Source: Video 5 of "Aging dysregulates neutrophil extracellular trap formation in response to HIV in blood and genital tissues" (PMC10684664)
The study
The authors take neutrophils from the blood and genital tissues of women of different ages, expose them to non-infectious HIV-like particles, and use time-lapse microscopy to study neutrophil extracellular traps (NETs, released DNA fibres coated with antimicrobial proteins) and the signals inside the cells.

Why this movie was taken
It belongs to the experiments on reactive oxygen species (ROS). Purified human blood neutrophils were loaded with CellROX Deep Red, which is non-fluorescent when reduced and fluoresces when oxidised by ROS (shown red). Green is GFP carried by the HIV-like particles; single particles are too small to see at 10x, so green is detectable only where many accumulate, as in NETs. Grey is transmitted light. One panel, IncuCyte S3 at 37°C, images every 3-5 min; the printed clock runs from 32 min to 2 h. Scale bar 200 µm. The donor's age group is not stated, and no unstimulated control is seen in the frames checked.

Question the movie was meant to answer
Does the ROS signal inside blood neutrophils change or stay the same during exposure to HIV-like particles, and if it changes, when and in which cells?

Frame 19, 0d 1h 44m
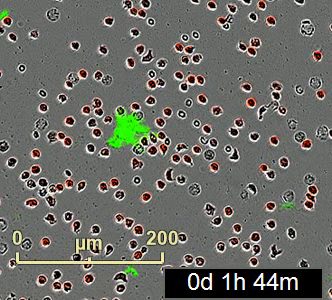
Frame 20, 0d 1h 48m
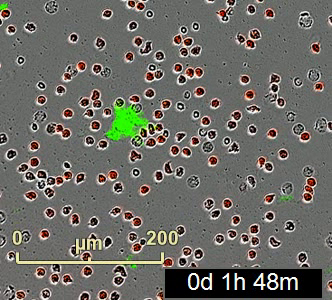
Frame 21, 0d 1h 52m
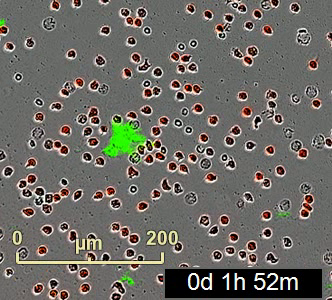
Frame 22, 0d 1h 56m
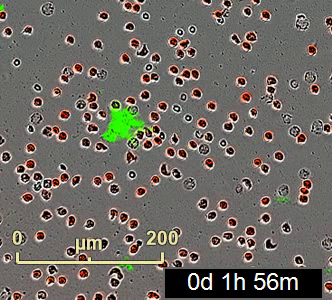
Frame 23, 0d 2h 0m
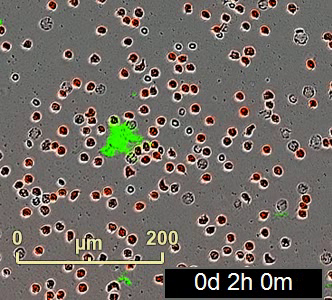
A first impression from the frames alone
A responder loses CellROX and turns pale while its touching neighbours keep brightening. Seen: the cell is clearly positive at 1h44, dimmer and ragged at 1h48, then pale, granular and without clear CellROX from 1h52 to 2h. No GFP-rich material extends from it. Inference: the membrane leaked and oxidised dye escaped, so the dye would miss former responders and some unlabelled pale cells may have been positive. It also suggests that high oxidation can end in lysis without visible NET release, although NETs free of particles would be invisible here.

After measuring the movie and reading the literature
One neutrophil turns granular and loses ROS dye
One blood neutrophil that had been lighting up for oxidation like its neighbours lost that light within about eight minutes as it turned speckled, most likely because it died and leaked the dye, but this was one clear case among 71 and it had not been unusually oxidised.

No membrane-impermeant dye was used in this movie, so the proposed membrane leak is untested. The dye loss itself is real. After correction for stage jitter, the cell left of the particle cloud gained CellROX from about frame 11 to 36 units at frame 19, then fell to 24, 10, 5 and 4 by frame 23. Its two touching neighbours rose from 30 to 41 and from 17 to 26. It was the only one of 71 red peaks to lose its signal: ratio 0.40, next lowest 0.88. The authors' Figure 4A shows the same field at 2 h, with a red panel free of phase contrast: the cell is black and both neighbours are red. Bleaching, focus and overlay contrast therefore do not explain it.

By eye the interior became pale and speckled at frame 21, one frame after dimming began. This part is weaker in numbers. Core grey rose after frame 20, but two early frames were as light, and the wider disc did not lighten. A rim fit found no swelling in this cell, although it detected swelling in another, cell A. No green material and no leaked-dye halo appeared. Permeabilisation remains the best reading, at about 60%. A late NETosis stage before rupture is the main rival, since rounding and chromatin expansion precede rupture in published work; particle-free DNA would be invisible here. Movie 3 gives slight help: one of six inspected cells flashed, paled and lost much of its calcium dye, while the other five were ambiguous or did not fit. Movie 1 could not decide.

The broader inferences fare worse. The cell ranked 26th of 71 at its peak, so it was not highly oxidised. Of 18 pale cells at frame 23, 16 never exceeded 13 red units, one was this cell and one was ambiguous; 14 were already light at frame 8. In this field, pale unlabelled cells are mostly not former responders. One loss in about 71 peaks would barely change the population ROS curve by 2 h.

The paper plots total ROS per image and reports no single-cell loss. Its death count, at 30 minutes and without CellROX, found no effect of the particles. The nearest paper opened already shows permeable neutrophils that do not release NETs, using a DNA dye. What is left as new is one single-cell trace of CellROX loss: an expected limit of a dye readout, clearly seen once, with cause and frequency unknown.

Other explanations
1) Intact late NETosis stage (chromatin filling the cell, membrane not yet ruptured) with dye lost by mitochondrial depolarisation or quenching: about 20%. For: rounding and chromatin expansion before rupture are described in PMC6138659; dimming starts before the speckling. Against: almost complete loss in 8 minutes. 2) Living cell that exports or re-reduces the dye, with a change of shape: about 10%. For: swelling was not measurable. Against: no other of the 71 peaks does this. 3) Cell swap or overlap: about 5%. Against: the trio stays in place through frames 13-23. 4) Focus, bleaching, compression or display: about 5%. Against: touching neighbours rise in the same frames and Figure 4A agrees. Release of particle-free DNA cannot be excluded and may go with leakage or with rival 1.

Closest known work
Nearest: PMC5529471 (opened): live imaging of neutrophils that become Sytox-positive and never release NETs after S. aureus or its toxins. Same: permeable neutrophils without NETs. Differs: DNA dye, bacterial toxin, no ROS trace. PMC6138659 (opened): rounding and chromatin expansion before rupture; PMA, LPS or ionophore, no CellROX. PMC5423591 (opened): ionomycin makes membranes porous within 15 minutes, then DNA leaks slowly; no CellROX. PMC10927726 (opening only, not read): CellROX probes in ram sperm. Left as new: one single-cell trace of CellROX loss during HIV-particle exposure. No paper aligning CellROX loss with neutrophil paling was found in a limited search.

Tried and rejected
Automatic segmentation and linking followed the target for only two frames, so its empty event list was discarded. The red-peak search that replaced it finds the target as positive control, but tolerates a 3-5 px search and could miss losses beside bright neighbours. An earlier reading that the rim moved outward from a fixed centre was withdrawn: frame 18 already peaked at the outer position and the free-centre fit found no swelling. Movie 3: P4 was low (3-13) for most of the movie, jumped to 22 at frame 20 and fell to 3, possibly a passing signal; P6 fell from 31 to 2 and then rose to 14; P2 faded slowly from 12 to 6; P3 and P5 paled with little dye to lose. None of these is counted as a repeat. Movie 1 search returned debris and a flash. Videos 2 and 4 were not opened; neither carries CellROX.

